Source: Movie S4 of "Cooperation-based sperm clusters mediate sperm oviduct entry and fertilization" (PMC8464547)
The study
The authors examine how mouse sperm behave in the female reproductive tract after mating, using tissue clearing with 3D imaging, males with altered sperm number, and Tex101 knockout males, whose sperm have normal counts, motility and morphology.

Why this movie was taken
To record the swimming of Tex101-null sperm for frame-by-frame analysis; the preceding movie is the wild-type counterpart. Sperm were released from uteri of normal C57 females 1.5 h after coitus and put into viscoelastic medium. Single panel, greyscale transmitted light (it looks like phase contrast; not stated), with no fluorescent marker shown. Many sperm, with heads and tails, lie in and out of focus. No clock or scale bar is printed; frame interval and playback speed are not stated.

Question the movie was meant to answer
How do the flagella of these sperm bend, relative to the hook of the head, as they swim?

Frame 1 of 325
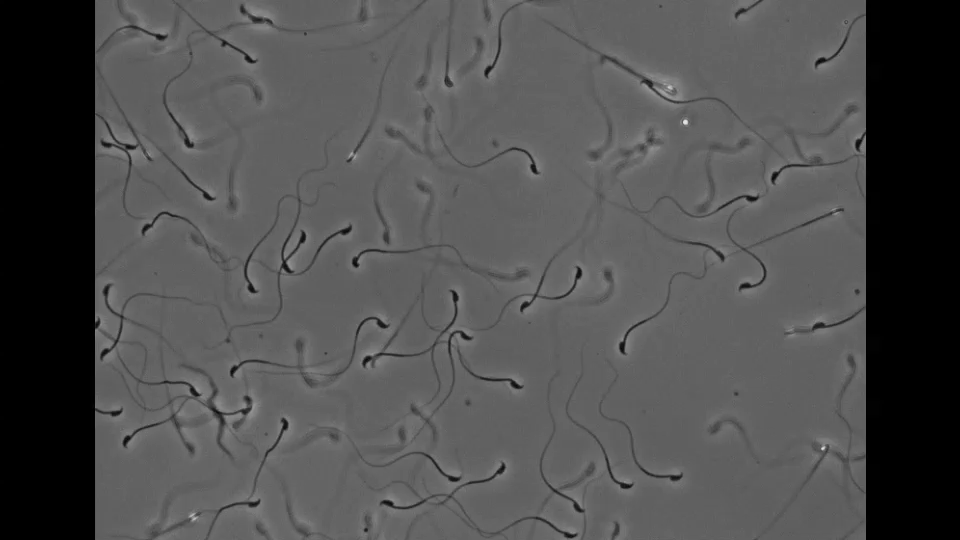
These are mouse sperm: each has a hooked head carrying the nucleus and acrosome, a thick mitochondria-wrapped midpiece, and a long, tapering principal piece. Dyneins slide the axoneme's microtubule doublets, and because sliding is resisted and alternates between sides, bends travel tailward and push the cell forward. The asymmetric head gives each bend a direction, pro-hook (toward the hook's side) or anti-hook; in other work the two are linked to different calcium signals (PMC4440731).

In other studies, TEX101, a testicular germ-cell glycoprotein, is needed for normal ADAM3 on sperm, and males lacking it make sperm that cannot migrate into the oviduct (PMC6744855, PMC4804279). This recording asks whether their bending is altered, after time in a real uterus and in a medium that, like tract fluid, resists movement elastically.

The sperm are mostly separate and point in many directions, with no shared heading. Many flagella hold smooth C or S curves, as expected of an axoneme bent in opposite directions along its length. Hooks are readable on flat-lying cells, and nearly all lie to the left of the cell's own heading, so the heads rest with the same face toward us. Several straight-looking tails end in narrow, bright heads, probably cells turned edge-on, which hides their bends rather than proving stiffness. One frame cannot show which cells are beating or progressing.

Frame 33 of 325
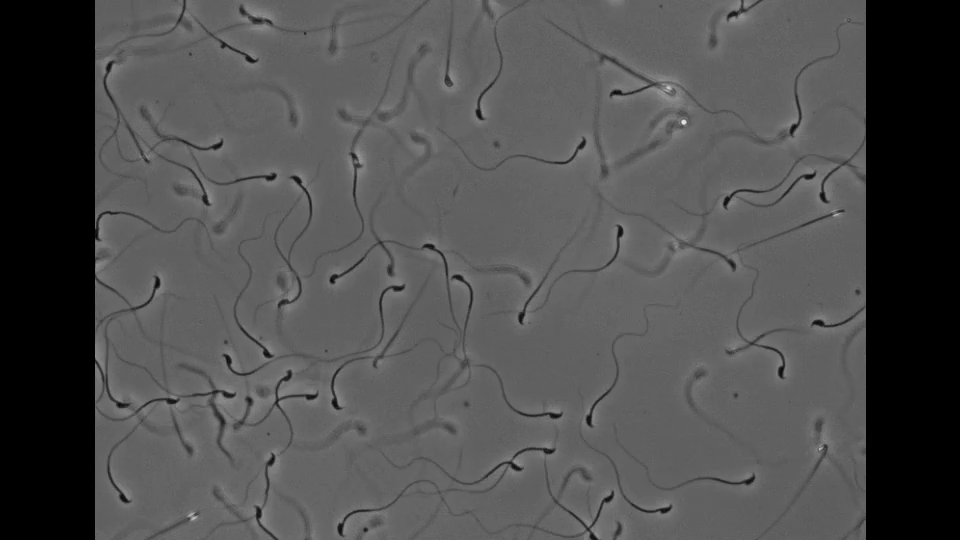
Many of these Tex101-null sperm are beating and advancing head-first, so their axonemes have ATP and coordinated dynein activity. Several cross a substantial fraction of their own length, trailing an S-shaped tail, while the head swings across the path. In one cell swimming past a neighbour, the front of the flagellum curves first to one side and later to the other, showing that the bend reverses rather than holding. The swing is probably the head's reaction to each midpiece bend.

Beating and progress are not the same: one cell near the crowded cluster swings its head and reverses its curve yet gains little ground, perhaps because it is lightly attached or its bends are less effective.

My first note was too generous to the straight-tailed cells: several keep the same line and place throughout, so they are more likely immotile or stuck than swimmers seen edge-on. Pro-hook versus anti-hook balance needs individual beats followed frame by frame.

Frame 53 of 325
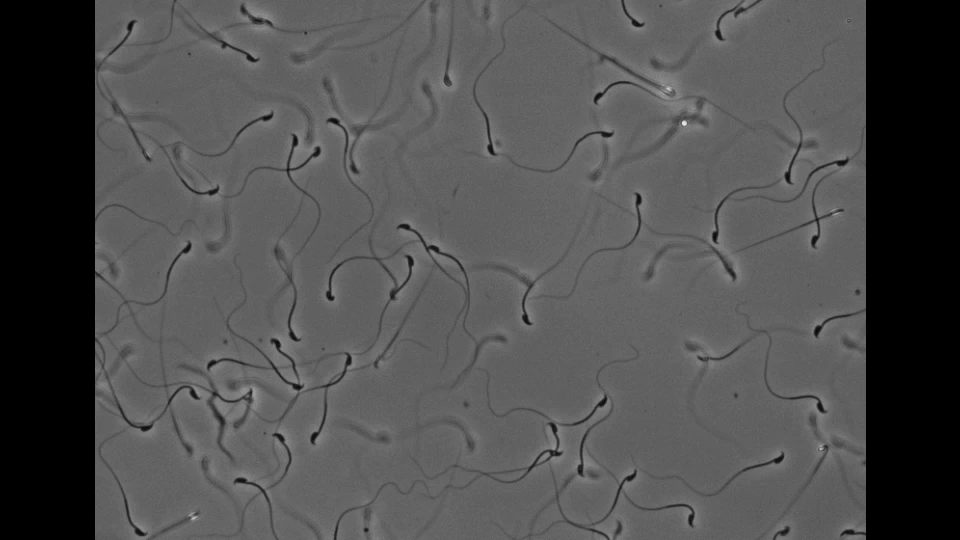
Single beats can now be followed in these Tex101-null sperm, and the better swimmers bend both ways. In a cell left of centre, the midpiece starts bent so the head swings to one side, bends over to the opposite side by frames 41 to 44, then returns by 48 to 49, completing roughly one cycle in about 16 frames while the head advances. The principal piece keeps its S-shape, consistent with bends travelling tailward. The hook stays on the same side of the head throughout, so the cell does not roll over: the bend at frames 41 to 44 is pro-hook and those at 33 and 48 to 49 are anti-hook. One axoneme is therefore using both opposing doublet sets.

A nearby cell behaves differently: its C-shaped front flagellum flattens and deepens again on the same side, the side its hook opens toward, and it advances about half as far. Such one-sided, pro-hook bending could reflect biased dynein activity, perhaps calcium-dependent.

Two swimmers' heads overlap from about frame 36 to 48, then separate as the cells continue, so the encounter, whether contact or crossing at different depths, leaves no lasting attachment. The stationary straight-tailed cells remain unchanged.

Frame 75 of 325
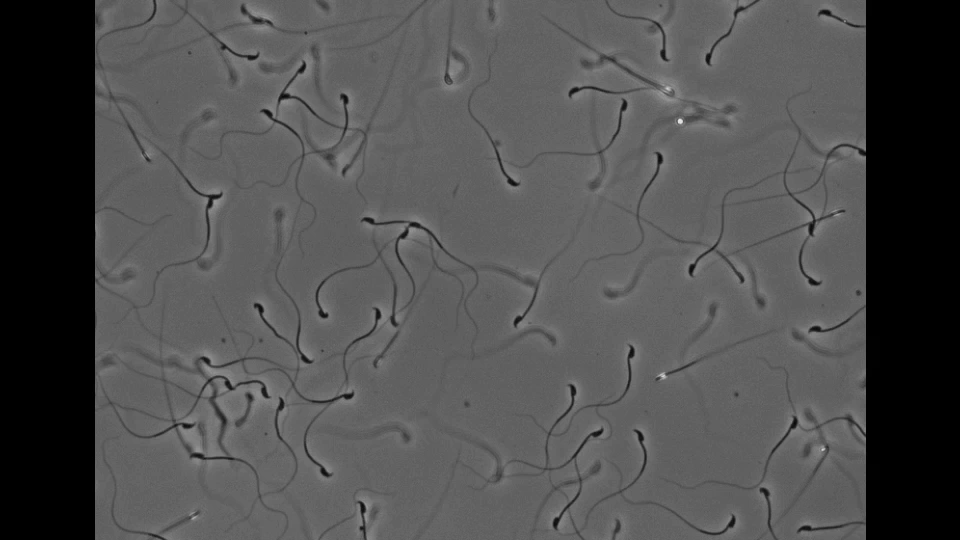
Some of these Tex101-null swimmers turn edge-on, rotating the beat plane relative to the viewer. One cell right of centre starts with a visibly curved midpiece, then mid-interval its flagellum looks straight and its head narrow and bright; yet it keeps advancing head-first. It is therefore still beating, probably largely toward and away from us. So my frame 33 correction went too far: a straight look alone does not mean immotile, though the fixed straight cells still look stuck or inactive.

The C-shaped cell repeats its one-sided cycle, strongly curved at frame 53, again at 64 to 65 and again at 75, with flattening between. That regularity suggests a persistent pro-hook bias in dynein-driven bending. The swimmer beside it alternates sides at a similar pace, so asymmetry varies between cells and a 16-frame cycle is not general. The C-shaped cell now advances almost as far as this two-sided neighbour, so one-sided bending does not stop it swimming.

Flat-lying heads keep the hook on the same side of their heading, so complete rolls look rare here. In other work, mouse sperm often flash bright from rolls that are attempted but not completed (PMC4354980).

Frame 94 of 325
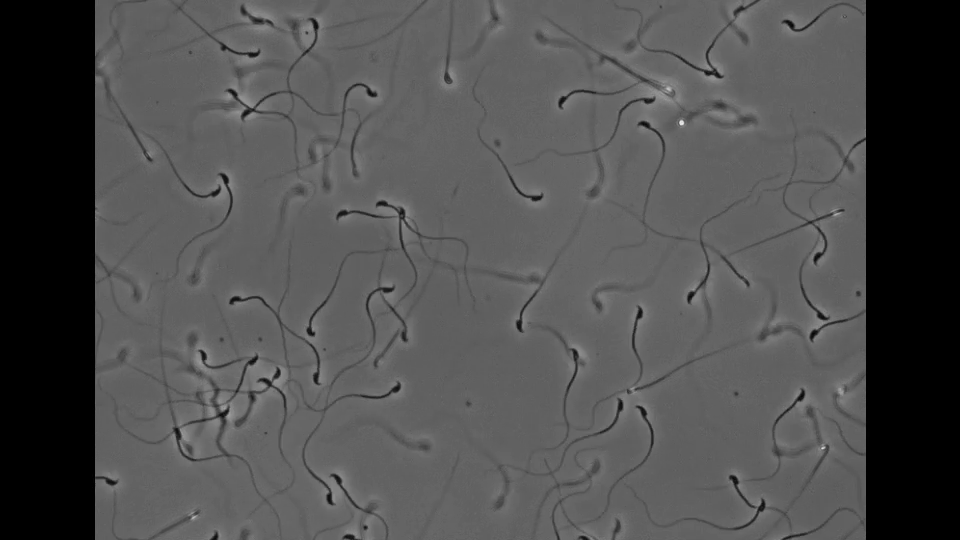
A Tex101-null swimmer makes a large bend reversal beside a stationary neighbour at left. Its midpiece first curls so tightly that the head swings away from the direction of travel and partly back, then straightens as the head slides past the neighbour's head, and by the end curves to the opposite side. The hook stays on the same side of the head, so this is a change in the axoneme and not a roll: the tight curl near frame 81 is anti-hook and the curve at frame 94 is pro-hook. The doublet set that dominates sliding has probably switched. The two cells do not stay joined. The neighbour holds a steady pro-hook curve and keeps its place; because it swung its head the opposite way and back between frames 61 and 70, it is more likely attached than inactive.

The C-shaped cell deepens and flattens once more on the same side, again roughly 12 frames apart, and moves about as far as the two-sided swimmer beside it, so its bias persists without halting it.

Right of centre, a cell goes from straight with a narrow, bright head to dark and gently curved, then back, while creeping forward. This supports repeated turning edge-on, with some beating out of view.

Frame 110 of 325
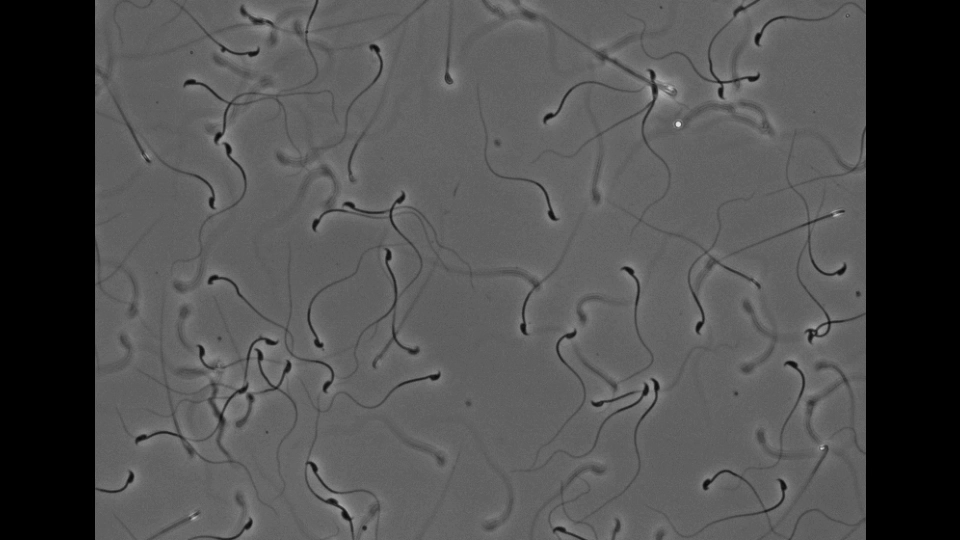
The stationary neighbour at left swings again: its front flagellum starts in the pro-hook curve it has been holding and, from about frame 103, bends over to the anti-hook side, carrying the head round while the rear of the cell hardly shifts. Its axoneme is probably bending against light attachment. The swimmer's flagellum overlapped its head, but the same swing happened near frames 61 to 68, before that overlap, so no push is needed to explain it. It holds each curve longer than the free swimmers do.

That swimmer bends one way, reverses, then returns to its starting curve in about 16 frames while advancing, so its earlier tight curl fits an alternating beat rather than a permanent turn. The C-shaped cell flattens and curves again on the same pro-hook side, and both it and the two-sided swimmer beside it advance equally slowly.

Turning edge-on does not guarantee progress. Near the upper left, one cell's head turns bright and its tail straight, then both revert in place, perhaps an attempted roll. Right of centre, another changes from straight to flat-lying and hooked while sliding past two heads without joining them.

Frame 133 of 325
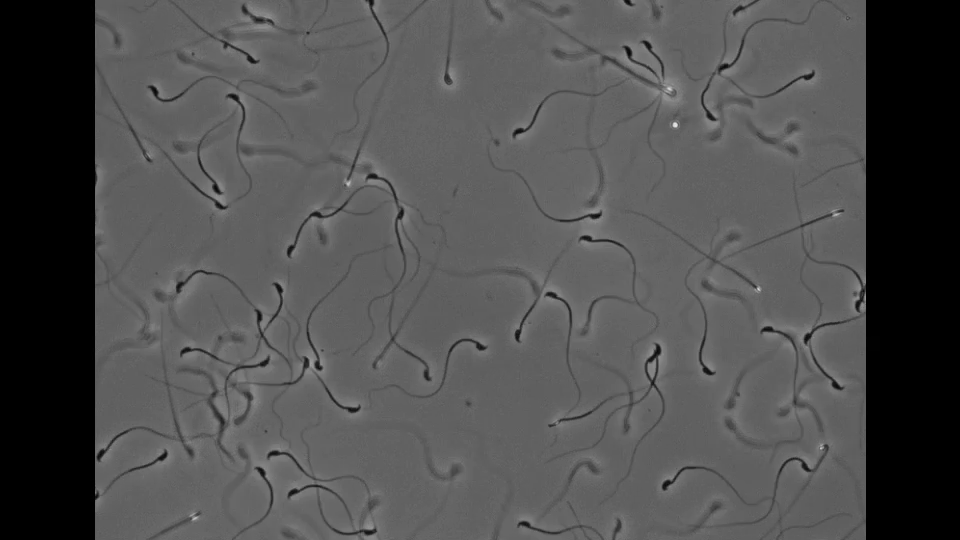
These Tex101-null sperm show that a biased beat can still propel. In a swimmer above the crowded cluster at left, the front flagellum arches deeply toward one side, flattens or reverses weakly, then arches again, with deep bends about 10 to 12 frames apart, while the head steadily gains ground. Its hook opens toward the deep bend's concave side, so this is a pro-hook-dominated beat, with one set of axonemal doublets probably sliding more than the opposing set.

The C-shaped cell keeps nearly the same rhythm and the same pro-hook bias. It advances about two-thirds as far in this interval, and since frame 33 it has covered roughly half its own length. Both biased cells therefore make headway, and the bias itself gives no reason to suppose the slower one is tethered.

Left of centre, several swimmers advance in a loose file, one head lying over another's midpiece. In other work, viscoelastic fluid makes bull sperm swim in shifting groups (PMC5466690); here that is only a guess, since crossing paths at different depths could look the same.

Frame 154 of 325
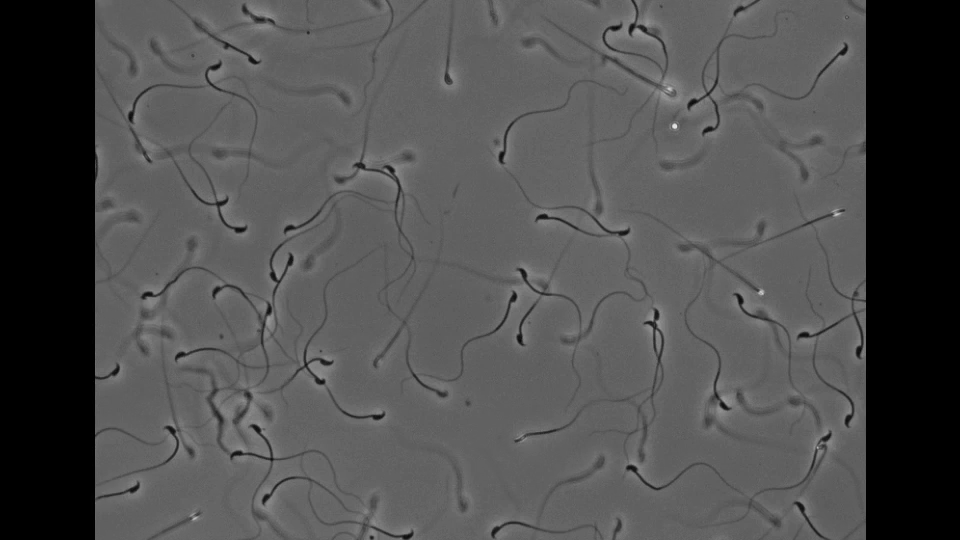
The biased swimmer above the left cluster keeps its asymmetric, propulsive rhythm: its front flagellum arches deeply toward its hook, flattens with a slight counter-bend, and arches again about every 8 to 10 frames while the head gains ground. The opposing doublets therefore seem to slide too, only less. In contrast, a swimmer at lower right turns a deep pro-hook arch into a full anti-hook U-shaped bend by frame 140, its hook staying on the same side, so the balance differs between Tex101-null cells.

Encounters also differ. Two central swimmers approach, cross heads and continue in opposite directions, and at upper left a swimmer slides past a stationary neighbour's head. Contact, if it occurred, was brief. Right of centre, however, two cells advance with their heads side by side throughout. At the top, two neighbours turn their heads the same way, straighten and turn again nearly together, with little progress. Fluid coupling or a shared attachment could explain this; neither is shown.

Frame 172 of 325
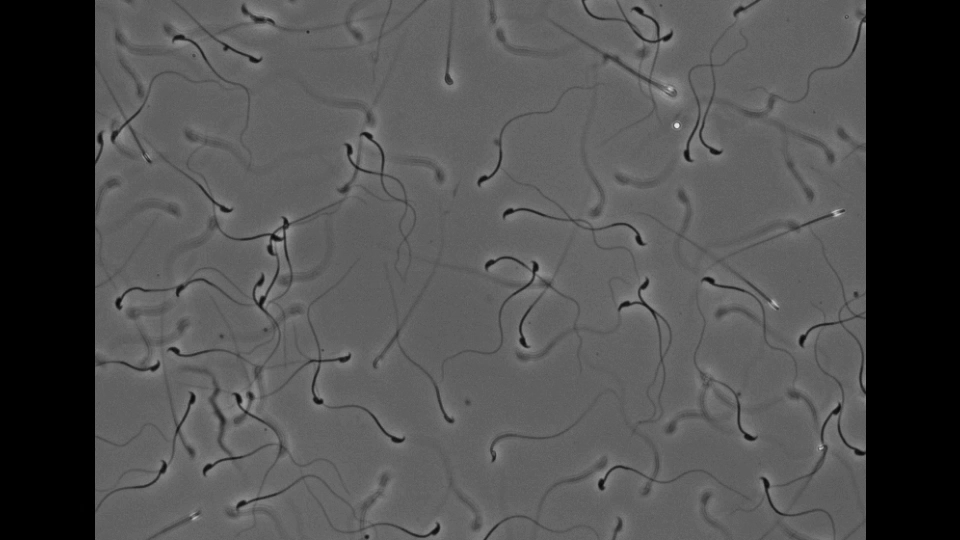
Two Tex101-null swimmers above the left cluster now beat almost in step. As the rear cell's head comes up over the leader's tail, both front flagella arch to one side (frames 162 to 166), counter-bend (169) and arch again (172), and both gain ground. The leader is the biased swimmer of frames 133 and 154. It now makes plain anti-hook counter-bends (157 and 169) between its pro-hook arches, so its bias is weaker than I implied: opposing doublet sets probably take turns sliding. The shared phase could come from flow or elastic stress linking the two tails, or from similar beat rates briefly aligning.

Beside them, two cells meet nearly head-on, slide past and keep swimming, so crowding does not by itself bind these sperm. Right of centre, the side-by-side pair's heads splay apart near frames 163 to 166, come together at 169 and splay again while their tails stay close, which argues against firm head-to-head adhesion but shows that the two cells keep company. At lower centre, a narrow, bright head becomes dark and hooked as the cell advances, consistent with turning during propulsion.

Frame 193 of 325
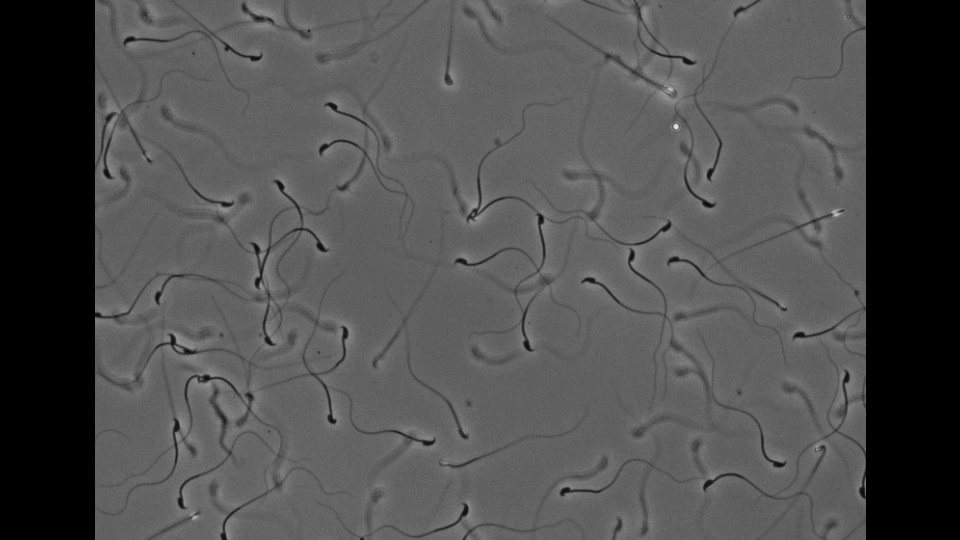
The in-step beating of the two swimmers travelling in file above the left cluster slips apart, which weakens the case for locking through flow or elastic stress that I left open at frame 172. The leader arches deeply around frames 172 to 175 and again at 186 to 189. The rear cell arches near 172, 183 to 186 and 193, so it ends arched while the leader has flattened. Their axonemes probably run at slightly different rates that briefly coincided, though weak coupling remains possible. Both keep gaining ground.

Beside them, the knot of overlapping sperm loosens: one Tex101-null cell swims out sideways while two others advance in roughly opposite directions. Overlap therefore has not tied these cells together. The side-by-side pair's heads separate further, again arguing against head adhesion. At centre, two swimmers bring their heads together at the end; attachment cannot yet be judged.

At lower centre, a hooked head turns narrow and bright as the cell advances, supporting repeated rolling during propulsion.

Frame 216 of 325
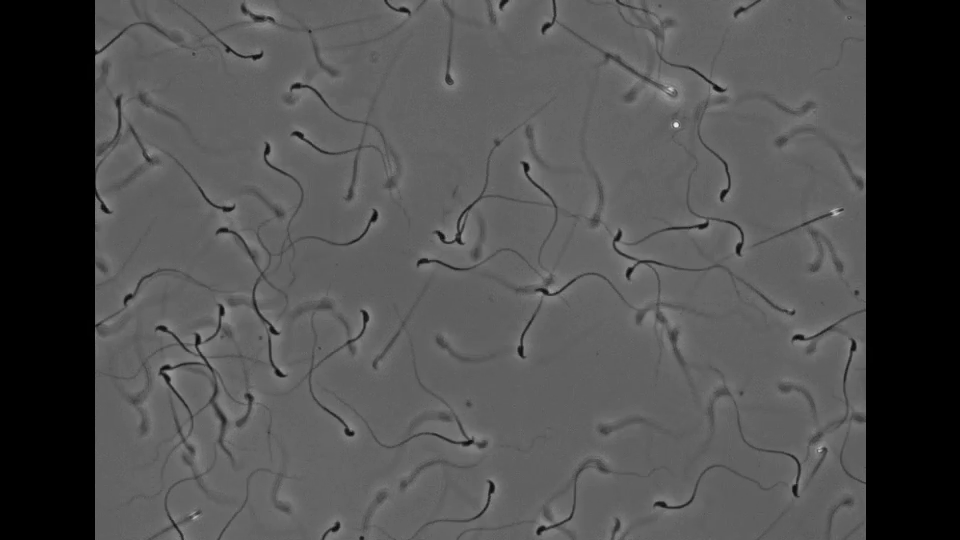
Tex101-null axonemes keep alternating bends while the knot of overlapping sperm left of centre opens further: two heads move on in one direction, two in roughly the opposite, and a fifth cell swims out sideways. None is held by its neighbours, so crossing, not adhesion, best explains that overlap.

Above the knot, the lower of two swimmers heading the same way shows a two-sided beat: it arches pro-hook at frame 193, counter-bends anti-hook at 201, arches again at 208 and counter-bends by 216, roughly one cycle in 15 frames. The trailing swimmer of the in-file pair arches deeply near 193, 205 and 216. Between the first two arches, at 198 to 199, it makes a full anti-hook bend that lifts the head the other way, and between the next two it only flattens or bends weakly back. Its beat is therefore two-sided as well, and the depth of its counter-bend changes from cycle to cycle, probably from uneven sliding of opposing doublets.

The stationary neighbour swings its head aside and back without advancing, strengthening the case for tethering. The two central heads remain close but shift past each other, so firm attachment looks less likely, though a brief hold remains possible.

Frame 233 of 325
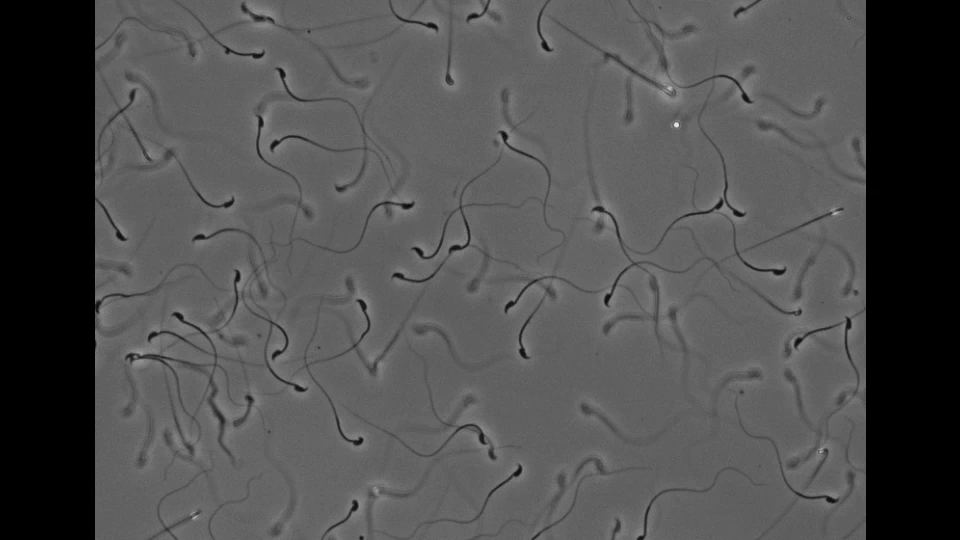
Tex101-null sperm differ in how evenly their opposing doublets drive the beat. Above the left cluster, the lower of the two same-direction swimmers arches pro-hook again near frames 222 to 225, then flattens, matching its roughly 15-frame rhythm. Its neighbour bends one way near 219, the other by 225 and back near 230, a two-sided cycle of about 11 frames; its hook curls away from the 219 and 230 bends and toward the 225 bend, so the first and last are anti-hook and the middle one pro-hook. Below, another cell's front flagellum curves pro-hook by 225 to 227 and curls anti-hook by 233, a fast reversal with the hook on the same side of the head.

Where the first two cross, one head lies against the other's midpiece at 225 and is clear by 227. The two central heads draw apart as well, which answers my question about attachment: any hold was brief. In the left cluster, two heads stay close while advancing, briefly splaying near 222; adhesion, overlap or shared swimming could explain this.

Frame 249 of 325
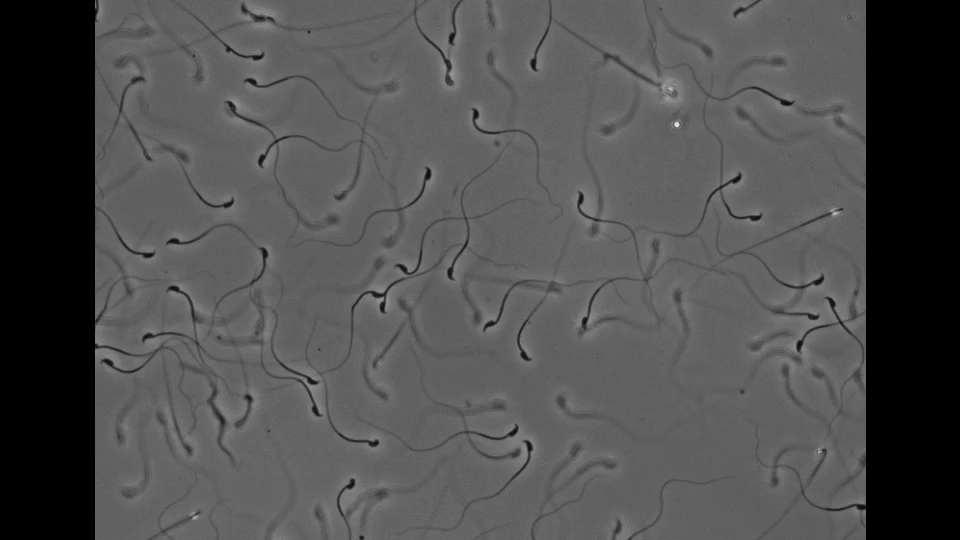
These Tex101-null cells beat at different paces. A swimmer leaving the left cluster arches pro-hook at frames 239 to 242, nearly straightens at 244 to 245, arches again at 246 to 248 and relaxes by 249, still advancing. The lower member of the upper pair is slower: it arches at 236 to 237, counter-bends or flattens at 241 to 245, and arches again by 246 to 249, a cycle of about 10 to 12 frames. In both cells the bend changes gradually from one recorded picture to the next, so beats are being followed rather than skipped.

Alternation itself holds. The slower swimmer probably uses both doublet sets, unevenly. Its head crosses its neighbour's midpiece, and both keep beating, so the overlap did not bind them. Near the cluster, another cell's front flagellum curls anti-hook at 237 to 239 and pro-hook by 249.

At centre, two oncoming heads have just met; whether they hold cannot be judged yet.

